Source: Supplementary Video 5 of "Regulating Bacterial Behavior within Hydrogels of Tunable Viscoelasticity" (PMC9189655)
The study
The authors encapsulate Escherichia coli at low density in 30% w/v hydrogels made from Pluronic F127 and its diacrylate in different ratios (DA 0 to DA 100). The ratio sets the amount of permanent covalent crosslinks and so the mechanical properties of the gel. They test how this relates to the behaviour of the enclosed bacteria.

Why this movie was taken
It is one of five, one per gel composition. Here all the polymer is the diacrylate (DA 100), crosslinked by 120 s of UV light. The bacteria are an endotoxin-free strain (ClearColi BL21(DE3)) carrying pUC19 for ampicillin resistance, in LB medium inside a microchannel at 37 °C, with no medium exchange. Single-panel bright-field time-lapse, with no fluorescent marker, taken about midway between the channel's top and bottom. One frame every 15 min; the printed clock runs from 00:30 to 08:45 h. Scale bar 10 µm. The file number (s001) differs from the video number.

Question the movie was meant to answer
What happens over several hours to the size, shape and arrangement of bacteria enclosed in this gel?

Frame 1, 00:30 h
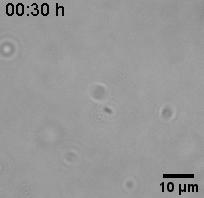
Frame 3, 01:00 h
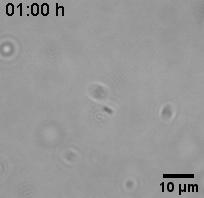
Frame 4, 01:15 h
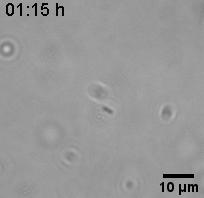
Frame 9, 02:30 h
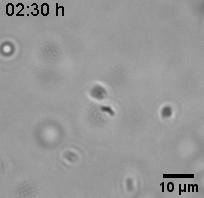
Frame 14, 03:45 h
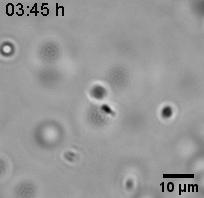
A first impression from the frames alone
Independent trapped lineages collapse from long to compact within about 45 minutes of each other. Seen: the large neighbour goes from a long, pale-flanked body (02:00) to a round dark one (02:15). The side lineage shortens at about 02:00-02:15, the focused rod kinks at 02:15-02:30, and the lower-edge rod shortens at 02:30-02:45. They lie about 5 to over 20 µm apart and at different depths. Inference: unsynchronised cells embedded at random ages should fold at scattered times. The clustering suggests either a shared clock, such as a first division aligned by loading, cooling or UV exposure, or a common mechanical threshold reached by similar growth. A global change in gel or focus is a third possibility. The notes record the individual events but do not treat the synchrony as a question.

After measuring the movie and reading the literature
Clustered buckling of trapped bacteria needs no clock
In one stiff-gel movie, three of five readable bacterial lineages clearly shorten within three consecutive 15-minute intervals, one changes weakly and one about 45 minutes later, a clustering that unsynchronised cells could show by chance in a simple model.

In the stiffest gel a trapped bacterium lengthens, then its short chain kinks or tilts into a compact body. The first reader saw several lineages do this within about 45 minutes and suspected a common clock. What cannot be tested comes first: there is one DA 100 field, no beads or z-stacks, unknown birth times, and a fold length seen in focus for one lineage of five.

What is seen. Of the four named lineages, three change clearly: the large neighbour at 02:00-02:15, the focused rod at 02:15-02:30 (4.88 µm, down to 2.57 by 02:45) and the lower rod at 02:30-02:45 (3.77 to 2.40 µm). The side lineage is weak, losing about 13%, with its step one interval later than claimed. A fifth, unnamed lineage reorganises at 03:15-03:30 without clean shortening. The four span 30 minutes, all five 75. No global step accompanies them. Some 'collapse' is probably tilt. The detector marks shape change, not folding as such, and misses the visible DA 75 fold by an hour.

Is the timing special? Cells of random age that fold at similar lengths should differ by about one doubling at most. The rod's length doubles in about 81 minutes. In an unsynchronised simulation at that rate, the four named lineages are as close as seen in 28% of draws, or 18% with 15% scatter in fold length; if four were picked from five, 64%. Faster doubling makes the cluster still more ordinary. Against the simplest model, doubling of 60 minutes or less with one fixed fold length cannot spread five lineages over 75 minutes. These are model results, not proof of a mechanism.

In DA 50, the only other movie with enough lineages, seven of seven chosen bodies have their strongest relative change between 02:15 and 03:45. That resembles this movie and separates neither explanation. Shared handling on ice, UV and warming may align cells partly; bulk cultures show no obvious long delay after 2 minutes of UV.

The source paper reports the substance: first buckling at 1.2 ± 0.6 h in DA 100, and narrower buckling times with crosslinking. Fig. 2d spreads nine colonies over about 0.5-2.5 h, and Fig. S5 marks this rod. Critical-length buckling of bacterial chains is known elsewhere. Figs S6 and S8 add no timing between neighbours.

Verdict: events partly confirmed, three clear of four; a special synchrony is not supported; the cause is untested. Tens of lineages with faster z-stacks would decide.

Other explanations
(1) Partial alignment by shared handling (ice, gelling, UV, warming), about 25%, possibly acting together with the limit. For: common history; 16 h pre-culture to OD 0.5-1; the tight four at 18-28% leave room. Against: five lineages span 75 min; DA 50 spans a similar time, which does not discriminate; bulk growth of a related strain shows no obvious long delay after 2 min UV (Fig. S15a, a check, shaken liquid, not single cells); growth resumption from stationary phase is reported as heterogeneous. (2) Projection: lineages tilt out of plane rather than shorten, about 8% as the main account, a contributor in at least the lower rod. The authors also infer z growth from contrast. (3) Global gel or focus step, about 2%: no matching drift or step, but no true beads.

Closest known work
Nearest: PMC9189655 (source, opened): same movie, same rod's buckling at 02:15-02:30, narrowed buckling times; it pools colonies and does not compare neighbours in one field. Left as new: only that within-field comparison, which shows no excess over chance that I could establish. PMC6533293 (opened, passages): Bacillus subtilis chains on agarose buckle at a critical length (138 ± 26 µm) hardly changed by growth rate; surface, other species, far longer. PMC13506060 (opened, passages): E. coli chains buckle at a critical length in a liquid crystal. PMC4208374 (opened, passages): E. coli microcolonies leave the plane depending on agarose. PMC12152833 (opened, passages): follow-up in Pluronic gels; no buckling passage returned. PMC4822139 (opened, passages): heterogeneous growth resumption.

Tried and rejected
Rod ROI misplaced in a check, redone in checks. DA 0 length after frame 15 breaks at the threshold and was not used. Blurred bodies (blur_ul, blur118, dark_ll) are noise-dominated and were not timed. The first simulation ignored 15 min sampling and scatter in fold length and was replaced by a check. My earlier use of DA 50 as evidence against a shared start is withdrawn, because its spread resembles this movie's. Searches found no paper on buckling synchrony; they cover titles and abstracts only.

